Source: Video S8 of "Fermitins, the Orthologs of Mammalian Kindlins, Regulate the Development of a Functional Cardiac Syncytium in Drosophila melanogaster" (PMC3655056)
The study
The authors use RNAi driven by Hand-Gal4 (active in cardiomyocytes, and also in pericardial nephrocytes and gut enterocytes) to silence Fermitins, the Drosophila orthologs of the integrin-binding protein Kindlin-2, and examine the structure and beating of the adult heart.

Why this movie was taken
It is the movement movie of a Hand-Gal4; UAS-Fit1 VDRC heart, to be compared with a control without the driver. The abdomen of an adult female, 5-7 days old, was opened in artificial haemolymph and the heart over body segments A2 and A3 was filmed. There is no fluorescent marker. The video was made greyscale and each frame was subtracted from the one before, so dark pixels mark movement between frames and white means no change; it is not a direct view of tissue. Single panel, 300 frames for 10 s (about 30 frames per s), but only about 57 frames are distinct, so repeats may not be biological. No scale bar or printed clock; orientation is not stated.

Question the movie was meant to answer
Where and when does this heart move, and how does movement in different regions relate over time?

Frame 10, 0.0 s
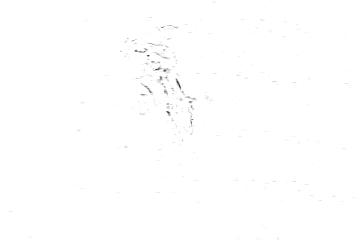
The fly heart is a muscular tube along the dorsal midline, with walls made of paired rows of cardiomyocytes whose mainly circular myofibrils squeeze haemolymph along the lumen. Alary muscles suspend it, longitudinal muscle fibres line its ventral side, and pericardial nephrocytes flank it. The beat is myogenic: excitation normally passes from cell to cell through electrical coupling, so neighbouring regions contract in a rapid, ordered sequence. In the undriven control (Video S6), the whole filmed stretch starts each beat within about 0.03 s. Integrins anchor the myofibrils to the matrix and support attachments between cells, and Fermitins bind integrin tails to help activate and stabilise them. Knocking down Fit1 therefore probes whether these anchors are needed for the tube to move as a unit. Because the driver also acts in nephrocytes and gut, an indirect effect is possible.

At this moment, one part of the preparation leaves rest while the remainder stays almost still. Beaded, roughly parallel oblique lines start to move, with more transverse edges at one end along a flank. The direct view of the same heart (Video S7) suggests that the tube runs across these lines, so they are probably circular fibres or folds of the wall. Because the region was quiet an instant before, it is probably beginning to shorten. Subtraction of one image cannot by itself separate shortening from relaxation, and still tissue is invisible. Whether the quiet regions follow will distinguish a local contraction from a travelling beat.

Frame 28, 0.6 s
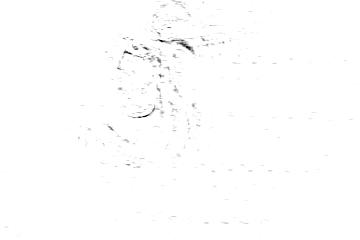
The first region has completed one beat and is already ending a second, shorter one. Its lines moved for about 0.1 s, paused, moved again at 0.2 s and then fell quiet: probably shortening, a brief hold and relaxation, all within about a quarter of a second. A flank at one end of the lines started the next movement just after 0.5 s, about 0.03 s before the beaded lines joined. The pattern now resembles 0.2 s, so this twitch is probably relaxing. The flank was also quiet between the two beats. Apart from small spots on the opposite flank, no tissue farther along the tube moved with either beat, although every one of the roughly 30 images per second is distinct. A normal travelling beat would have shown, so these contractions are local.

A curved edge beside the lines appears in the relaxation phase both times. It is the margin of a rounded neighbour, probably a pericardial nephrocyte or fat body lobe, tugged passively through its attachments. The subtraction shows only tissue that becomes brighter, so this margin can vanish during shortening although the neighbour is moving then too. Strong transverse edges and fainter ones farther out show the pull spreading to the flank and surrounding tissue.

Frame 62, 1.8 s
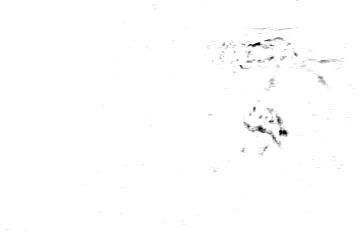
A second stretch of the preparation now starts a strong stroke of its own while the first is quiet. Edges move on two opposite sides, with smaller moving spots between them. In the direct view (Video S7) they belong to two vacuole-rich bodies facing each other across the tube. These may be valve cells, since adult fly hearts have three valves of two cells each (PMC11925464), or nephrocytes attached to the wall. Both sites are bounded at similar levels, so the heart's long axis probably runs from one to the other.

This is not the next step of a wave from the first region. That region made another brief twitch just after 0.6 s and then rested. At 0.9 to 1.1 s a third stretch, beyond the second along one flank, moved and returned with only slight dragging of one vacuole-rich body. At 1.3 to 1.4 s the first region's flank twitched without the beaded lines. About 0.3 s of quiet then preceded the present stroke.

Several parts of the tube therefore move separately and far apart in time, as if excitation often fails to pass between cardiomyocytes. If Fit1 loss weakens their attachments, coupling could fail and each group could pace itself, but that mechanism is a guess.

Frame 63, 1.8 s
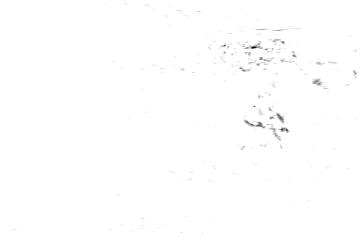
The second site is probably contracting, and its movement is now slowing. The same moving edges persist on both sides of it, but those on one side have shifted slightly toward those on the other, as expected if circular myofibrils are drawing opposite sides of the tube inward. Most edges are also thinner and more broken, so less tissue is being displaced than an instant before. I said earlier that subtraction cannot separate shortening from relaxation. That holds for a single image, but successive images can hint at direction; this remains tentative because edge positions in a difference image need not track the tissue exactly.

The outlying edges farther along also shift and mostly fade, which fits structures pulled passively by the same stroke. The first site stays almost still, so this stroke has not visibly spread there. That fits weak coupling between regions, but the interval is too short to exclude a delayed wave.

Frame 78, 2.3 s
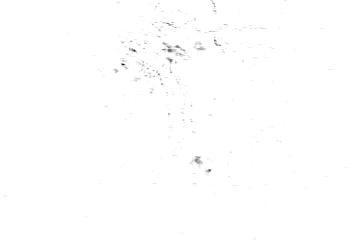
The flank beside the first region now twitches alone, after the second region has finished its beat. The second region paused after 1.8 s and then reversed at about 1.9 to 2.0 s, its edges moving outward again with a slow tail, as expected if its circular myofibrils lengthened and the tube reopened. About 0.2 s of near stillness followed. The flank is therefore starting a new movement and not relaxing after the second region's stroke.

Displacement is strongest along this flank, with two isolated spots moving at the same time on the opposite flank. Only faint beads cross the tube between them, so the two sides are moving unequally and most of the beaded tissue is probably being pulled lightly by a contraction limited to a few cells.

In the control (Video S6), the two flanks and the neighbouring segments start each beat together to within about 0.03 s. Separate movement here fits poor transmission between cardiomyocytes, perhaps because attachments weakened by Fit1 loss also disturb electrical coupling. That mechanism is a guess. A slow wave from the second region is unlikely, since nothing moved between them during the gap, though electrical activity that moved no tissue would be invisible.

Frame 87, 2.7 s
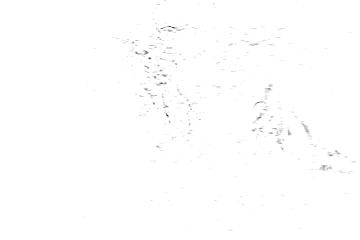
The first region is shortening in a full stroke, and a third stretch beyond the second site has started almost with it. The flank twitch seen at 2.3 s was a separate event: the flank moved back by 2.5 s, with a weak arc from the curved neighbour, and the tissue fell still. About 0.1 s later the beaded lines and the sharp oblique edges beside them began to move from rest, as at 0.0 s, and they are now weakening as shortening ends. The flank did not hand its movement smoothly to the beads, though an electrical delay of about 0.2 s between their starts is possible.

The distant movement began only 0.03 to 0.07 s after the first region's. It runs obliquely from the second site into tissue beyond it along one flank. One of the second site's two vacuole-rich bodies moves, but away from its partner and without the paired inward stroke of 1.8 s. It is therefore probably being dragged by the third stretch, whose earlier movement at 0.9 s looked the same.

This near coincidence could be conduction that works on some beats, or two independent beats that happen to meet. The third stretch moved at 0.9 s without the first region, which favours independence, but no membrane potential is recorded.

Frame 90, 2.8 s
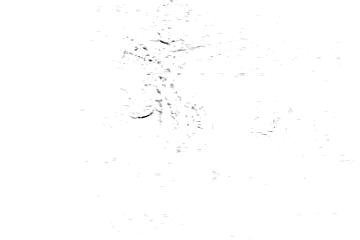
The first region is relaxing after a brief hold. Its shortening ended just after 2.7 s, it was almost still for about 0.05 s, and now the beaded lines and flank move strongly again. The pattern matches 0.2 s, with transverse flank edges and a sharp arc from the curved neighbour. In the direct view (Video S7) the flanks, drawn inward during the first burst, return toward their resting positions from this point. One contraction therefore makes two bursts, departure and return, and the present movement is not a second beat.

The third stretch moved until just after 2.7 s and has faded to a few traces, as expected if it is holding its own contraction before relaxing. The apparent trading of activity is thus the overlap of two cycles of similar length, begun almost together.

The curved neighbour is displaced sharply with the beads, as expected if the first region tugs it passively. Its arc marks the return because only brightening is drawn, so its absence from the shortening images did not mean that it was still.

No front is visible in the tissue between. Coupling on this beat and chance overlap both remain possible.

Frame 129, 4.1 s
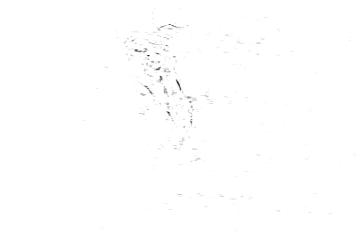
The first region starts another contraction by itself after a long rest. It and the third stretch finished relaxing just after 2.8 s, and almost the whole preparation then stayed quiet for more than 1 s, apart from a faint local movement on the opposite flank at 3.2 s. No stroke crossed any other region during that gap. The myocardium is thus not only uncoordinated but also often silent, unlike the control (Video S6), which beats about three times per second without such pauses.

The beaded lines are now active along their length, with sharp oblique edges beside them, exactly as at 0.0 s and as the lines left rest at 2.6 s. Because the tissue was still immediately before, this is the start of shortening. The main flank edge lies farther from the opposite side than during the return at 2.8 s, as expected for a wall leaving its relaxed position.

The curved neighbour's arc is absent, as in earlier departures from rest. The arc shows its margin on the return stroke only, so this does not mean that the neighbour is uncoupled from the wall.

The second and third stretches have not responded. Failed transmission between cardiomyocytes or separate pacing would both fit.

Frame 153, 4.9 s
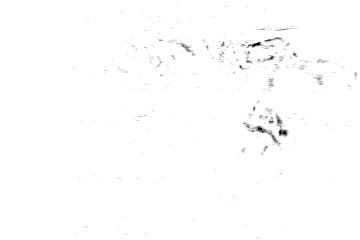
The second region is making a strong stroke, three seconds after its last one, while the first region's beaded lines are almost still. Both its flanks are displaced, with a pair of parallel edges on one and a thick, branching edge on the other, as at 1.8 s. Movement began in one of the vacuole-rich bodies an instant earlier, after this region had been at rest, so its circular myofibrils are probably shortening again.

The first region relaxed from its 4.1 s contraction at about 4.3 s and rested for half a second. Its flank then twitched alone at 4.8 s, without the beaded lines, and is now returning. That return is the oblique edge lying between the two regions. It is therefore not a late wave sent out by the second region, because the flank began moving before it.

The flank led by less than 0.1 s, so it could have triggered the second region. Against a regular link, the flank twitched at 1.3 and 2.3 s without any stroke in the second region, and the second region moved at 1.8 s without an immediately preceding flank twitch. Intermittent coupling or separate pacing of small groups of cardiomyocytes would fit. Whether this follows directly from Fit1 loss is not shown.

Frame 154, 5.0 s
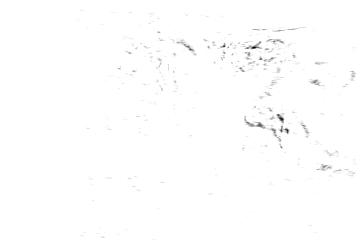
The second region is still shortening, but more slowly, and the third stretch beyond it has begun its own stroke. The strongest moving edges on both flanks of the second region have shifted slightly inward, as expected if its circular myofibrils are narrowing the tube, and most are now thinner and more broken. The same slowing followed the stroke at 1.8 s.

New, weaker edges appear beyond this region, on the side away from the first, in the same place as the movements at 0.9 and 2.7 s. The stroke at 1.8 s lacked them and displaced this tissue much less, so they are probably an active contraction of the third stretch rather than a passive pull. It starts 0.03 to 0.07 s after the second region. That delay would suit conduction, but this stretch has also moved without the second region, so chance is not excluded.

Toward the first region, the oblique edge is the flank still returning from its twitch at 4.8 s. Only faint traces of the beaded lines appear, so the stroke has not recruited them. Working conduction in one direction and none in the other would be possible if only some junctions between cardiomyocytes transmit.

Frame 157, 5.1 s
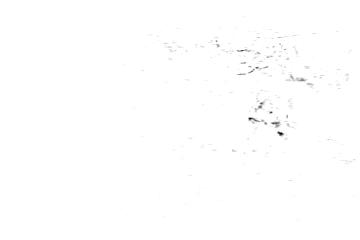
The second region has passed its peak and begins to relax. Its inward movement died away just after 5.0 s and it was nearly still for about 0.05 s. Now the edges on both flanks move again, and the direct view (Video S7) shows its two vacuole-rich bodies starting back toward their resting positions. Departure, pause and return fit circular myofibrils shortening, holding and lengthening as this stretch of the tube reopens. The same return occurred at 1.9 to 2.0 s after the previous stroke.

The third stretch, which kept moving as the second paused, now shows only weak outer edges, as expected in a brief hold before its own relaxation.

The flank beside the first region twitched once more just before this image, while the second region was pausing, and has already weakened. The beaded lines did not join, so the flank has now contracted twice in about 0.2 s without recruiting the rest of its own region. A local group of cardiomyocytes probably fired twice, perhaps because poor coupling after Fit1 loss left it free of its neighbours, although a stray impulse from the second region could also have excited it.

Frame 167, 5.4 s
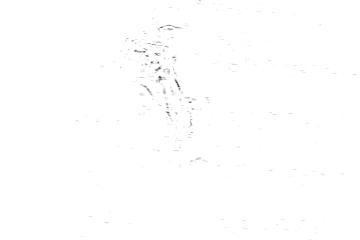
The first region starts a contraction after every other stretch has come to rest. The second region relaxed until about 5.2 s with a slow tail, while the third stretch and the twitching flank also moved back. The short oblique edge seen along the flank at 5.1 s was that return, not a signal advancing from the second region. Near stillness followed for about 0.2 s.

Now the first region moves across the tube along its beaded lines, with the oblique edges that marked its departures from rest at 0.0 and 4.1 s, so it is beginning to shorten. The curved edge beside the lines is probably a margin of the tugged neighbour.

The first region starts about 0.5 s after the second region began its stroke, long after that contraction had ended. In the control (Video S6), neighbouring regions start within about 0.03 s. A delay this long is hard to explain by slow spread through the wall, and nothing visibly crossed the tissue between. Separate pacing is the simpler reading, although very slow or hidden transmission cannot be excluded without electrical recording. The link to Fit1 loss is plausible, since severe loss of integrin-linked kinase in fly hearts gives arrhythmia and defective cardiomyocyte adherence (PMC4032615).

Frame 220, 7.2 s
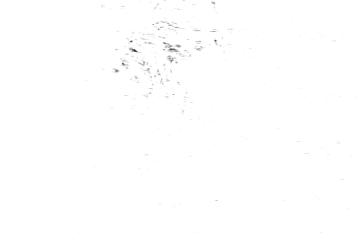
The flank beside the first region is starting a separate twitch, after the beaded part of that region has completed two more beats without the second region. The first region relaxed at 5.6 s from the contraction begun at 5.4 s, contracted again from about 6.4 s and was returning at 6.6 s, when its beads, transverse flank edges and the neighbour's sharp arc were all displaced. It then rested for about half a second. The present clusters along the flank, with a little spread to both sides, are therefore a new event and not the fading of that beat.

The third stretch contracted at 6.0 s and relaxed by 6.2 s, in the rest between the first region's two beats. The second region made no stroke in the whole interval. The beats of these regions are thus not one wave reaching each place late: they differ in number as well as timing.

Within the first region, flank and beaded tissue can also act separately. They moved together at 0.5 s, but the flank twitched alone at 1.3 and 4.8 s. Small groups of cardiomyocytes may be poorly coupled even around one segment, or a longitudinal or alary fibre may move the flank. How Fit1 loss would produce this is a guess.

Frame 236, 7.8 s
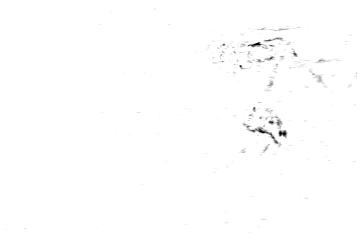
The second region begins its third strong stroke, again about three seconds after the last, while the first lies almost still. Paired edges on one flank and a thick branching edge on the other recur as at 1.8 and 4.9 s. One of the vacuole-rich bodies started to move an instant earlier, from rest, so this is the start of shortening, though no following image yet shows the edges converging.

Other parts were active in the interval, but not in sequence with it. The flank twitch begun at 7.2 s returned by 7.4 s, marked by a strong oblique edge, and a second flank twitch came and went at 7.5 to 7.7 s. The beaded lines joined neither. The third stretch contracted and relaxed at 7.3 to 7.5 s. The rounded outline beside it was the vacuole-rich body of the second site being dragged outward, without its partner and without a stroke of the second region.

The third stretch started within 0.1 s of the first flank twitch, so a link is possible, but a quarter of a second or more separates both from the second region's stroke. Regions thus keep different rates, with the second being the slowest and most regular. Separate pacing in poorly coupled cardiomyocytes would explain this most simply.

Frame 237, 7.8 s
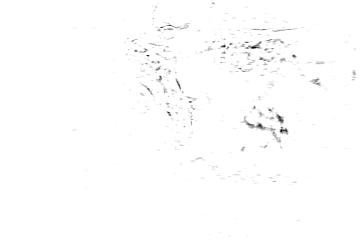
The two regions now shorten together: the first region starts while the second is in mid-stroke. In the second, the main edges on both flanks lie slightly closer together than an instant before, supplying the convergence not yet visible in the previous image and favouring shortening of its circular myofibrils. In the first, almost still one image earlier, the beaded lines are active across the tube, with the sharp oblique edges that have marked each departure from rest and a separate wavy edge along one flank. It is therefore starting a contraction rather than relaxing.

The first region begins only 0.03 to 0.07 s after the second, close to the near-simultaneous start of a normal heart. After the similar stroke at 4.9 s, the delay was about 0.5 s, and after the one at 1.8 s the first region's beaded lines did not contract for about 0.8 s. A link that works now and fails on other beats would fit unreliable coupling between cardiomyocytes after Fit1 loss. Two separate pacemakers drifting into coincidence would look the same, and the shrinking delay suits that reading. Small fragments extend from the second region partway along one flank, yet much of the tissue between stays quiet, so no travelling front is visible.

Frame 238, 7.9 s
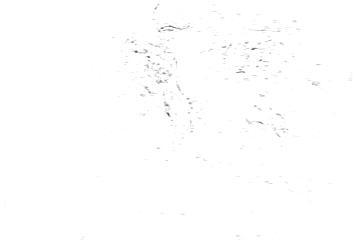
The second region is reaching the end of its shortening while the first is still contracting. In the second region, the thick branching edge thins to fragments and lies slightly nearer the opposite flank, whose main edge also shifts a little inward. This slowing convergence repeats the sequence at 4.9 to 5.0 s, so circular myofibrils are probably completing another local contraction.

The first region weakens less. Its beaded lines remain active, though more broken, and the wavy edge along its flank persists. It began only 0.03 to 0.07 s after the second, so the two contractions overlap almost completely, with the first slightly behind in phase. Movement outlasting the second region's stroke is hard to explain by passive pulling alone, and favours cardiomyocytes there shortening on their own schedule.

Only faint fragments mark the tissue between, with no advancing front. On this beat alone, the short lag would be compatible with conduction from the second region to the first. The widely different lags on its two earlier strokes make a chance meeting of separate rhythms at least as likely.

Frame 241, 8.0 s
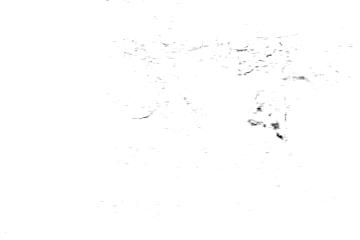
The second region has passed from shortening to relaxation. After its edges converged and weakened, it fell almost still for about 0.03 s, then moved strongly again with the main edges on both flanks shifting slightly outward, more clearly on the flank with compact dark patches. Convergence, pause and separation fit circular myofibrils shortening, stopping and lengthening as the tube reopens. The returns at 1.9 to 2.0 and 5.1 s followed the same course, so this region's contraction lasts about a quarter of a second each time.

During that pause the first region kept shortening across its beaded lines, and it faded just as the second began to move back. It is now at its own brief hold, about one step behind. The alternation between regions within this beat is therefore made by two similar cycles with slightly different starting times, not by activity being passed back and forth.

The first region shows only faint traces and a curved edge, probably its neighbour beginning to return. Weak fragments along one flank link the regions, perhaps through passive pulling. The small phase lag could be conduction on this beat, but does not establish coupling on the others.

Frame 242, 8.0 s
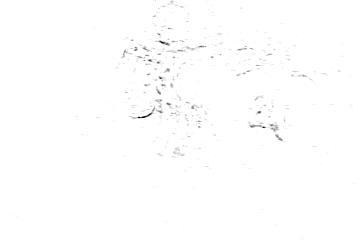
The second region is still reopening, but more slowly, while the first now relaxes strongly. In the second, the main edges on both flanks sit slightly farther apart than an instant ago, and most are thinner and fainter, as expected if its circular myofibrils are finishing relaxation.

In the first, almost quiet one image earlier, the beaded lines are active across the tube, with stronger transverse edges along one flank. The curved neighbour's arc sharpens, as on every earlier return, and a faint rounded outline, probably a pericardial nephrocyte, appears beyond that flank, so the pull reaches surrounding tissue. In the direct view (Video S7) this tissue moves back toward its resting position, so this is not a new contraction.

The first region has now shortened, paused and relaxed, with each step 0.03 to 0.07 s after the second's. For this one beat, that order would suit conduction from the second region to the first. The first region has contracted several times without the second, and lagged its earlier strokes by about half a second or more, so a single close match is weak evidence that they are coupled.

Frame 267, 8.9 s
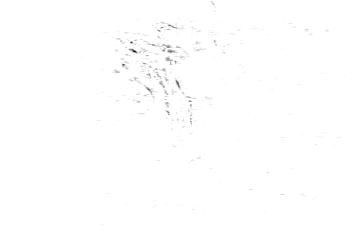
The first region is contracting again, this time with its flank and without the second region. Both regions finished relaxing by about 8.2 s, and the heart then rested for more than half a second apart from a faint movement on the opposite flank at 8.7 s. The flank began to move from rest, and about 0.03 s later the beaded lines were displaced across the tube as two nearly parallel rows, with sharp oblique edges beside them. This is the departure pattern of 0.0, 4.1 and 5.4 s, so the region is beginning to shorten. The curved neighbour's lower arc is missing, as in those departures, because it becomes visible mainly on the return.

The close agreement between regions at 7.8 s does not hold for this beat. The second region was fully at rest throughout the interval and shows no stroke now, so the first region did not need it to start. Within the first region, flank and beads act together here, as at 0.5 s, although the flank twitched alone at 7.2 and 7.6 s. Connections between groups of cardiomyocytes may therefore transmit on some beats only, perhaps because Fit1 loss weakens their attachments. Separate rhythms that sometimes meet would look similar.

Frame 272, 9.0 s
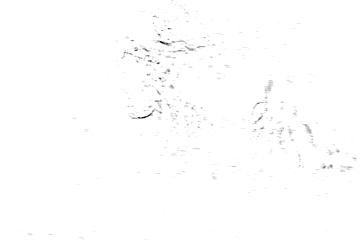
The first region has shortened, paused and is now relaxing, while the third stretch contracts. The paired beaded rows weakened to fragments by about 9.0 s and were almost still for one image. Displacement then returned in the pattern of every earlier return: strong transverse edges along the flank, scattered spots across the tube and a sharp arc from the curved neighbour. This is the end of the beat begun at 8.9 s, not renewed shortening.

Beyond it, soft edges and compact moving patches appear in and past the second site, as at 2.7 s. Their arrangement is that of the third stretch, with one vacuole-rich body dragged away from its partner and no paired inward stroke, so the second region itself is not contracting. The third stretch started about 0.1 s after the first region.

The lag was 0.03 to 0.07 s at 2.7 s, and the third stretch also contracted at 0.9, 6.0 and 7.3 s with no matching beat of the beaded lines. A variable delay with frequent failures would fit weak coupling after Fit1 loss, and separate pacing would fit at least as well. The nearly still tissue between shows no travelling front.

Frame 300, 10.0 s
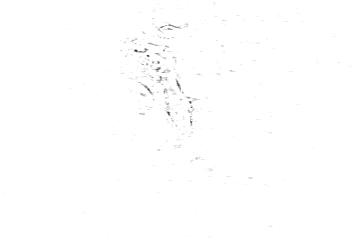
The movie ends as the first region begins another contraction by itself. It finished relaxing just after 9.0 s, the third stretch returned by about 9.2 s, and almost the whole heart was then quiet for about 0.7 s. The beaded rows have now been displaced across the tube from rest, with sharp oblique edges beside them, in the departure pattern of 0.0, 4.1 and 8.9 s. The clearest flank edge lies far from the opposite side and the curved neighbour's lower arc is missing, both as expected for a relaxed wall starting to shorten. The second and third regions are almost still.

Across the movie, the beaded tissue, its flank, the second region and the third stretch have each contracted alone. The second region made three strokes about three seconds apart, the third stretch made six, and the beaded tissue more than either. Their lags varied from almost none to more than half a second, and no front crossed between them. Separate pacing with at most occasional coupling explains this better than one wave with a fixed direction. The control (Video S6) moves as one and about three times per second. Weakened attachments between cardiomyocytes after the knockdown are a plausible cause, but the movie shows only movement.

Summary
The fly heart is a tube of electrically coupled cardiomyocytes that normally contract in a rapid, ordered sequence. Integrin attachments anchor their myofibrils, and Fermitins support integrin function. In this Fit1-knockdown heart, at least four parts contract locally: beaded tissue crossing the tube, its adjoining flank, a second region, and a third stretch beyond that. The larger contractions last about a quarter of a second and give two bursts, shortening and relaxation, separated by a brief hold. The first region's beaded tissue shortened from 0.0, 0.5 (with a second twitch just after 0.6), 2.6, 4.1, 5.4, 6.4, 7.8, 8.9 and 10.0 s. The second region contracted only at 1.8, 4.9 and 7.8 s; the third at 0.9, 2.7, 5.0, 6.0, 7.3 and 9.0 s. The flank twitched alone at 1.3, 2.3, 4.8, 5.0, 7.2 and 7.6 s. The heart was otherwise often silent for half a second or more. The control (Video S6) beats about three times per second, and its whole filmed length starts within about 0.03 s. Weakened attachments that disturb coupling are a plausible cause, but the movie does not show junctions or electrical activity.

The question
Largely answered. Movement is confined to small parts of the wall and is not a common beat. Regions differ in number of beats and in timing: after the second region's strokes, the first region's beaded tissue next started about 0.8, 0.5 and 0.05 s later. It started 0.03 to 0.15 s before the third stretch at 2.7 and 9.0 s, but the third also contracted without it. No front was seen crossing, although all images at about 30 per second are distinct. This favours separate pacing with at most occasional coupling. Electrical signals that move no tissue remain invisible. Cause is less certain than pattern: the Fit1-null heart (Video S12) beats regularly, so loss of Fit1 alone need not do this. Compensation in the null, or knockdown reaching other targets, could explain the difference. Another knockdown heart (Video S3) is slow but mostly synchronous, so severity varies.

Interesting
1. The second region is slow and nearly regular, with about 3.0 and 2.8 s between strokes, while the first region's intervals vary. Each may hold its own pacemaker. Confidence is moderate for independence, low for regularity because there are only three strokes. Calcium or voltage imaging with local pacing, in knockdown and control hearts, would test it.

2. The flank beside the beaded tissue sometimes twitches alone and sometimes starts with it (0.5 and 8.9 s). Coupling may fail even around one segment, or a longitudinal or alary fibre may move the flank. Confidence is moderate for separate action, low for the cell type. Labelled myofibrils and junctions in living hearts would separate these.

3. The second region's moving edges are two vacuole-rich bodies facing each other (Video S7), which converge during its strokes, while one is dragged away when the third stretch contracts. They may be valve cells, which occur as three pairs in the adult heart (PMC11925464), or attached nephrocytes. Uncoordinated segments could then impair valve action. Confidence is low; valve and nephrocyte markers with flow tracing would test it.

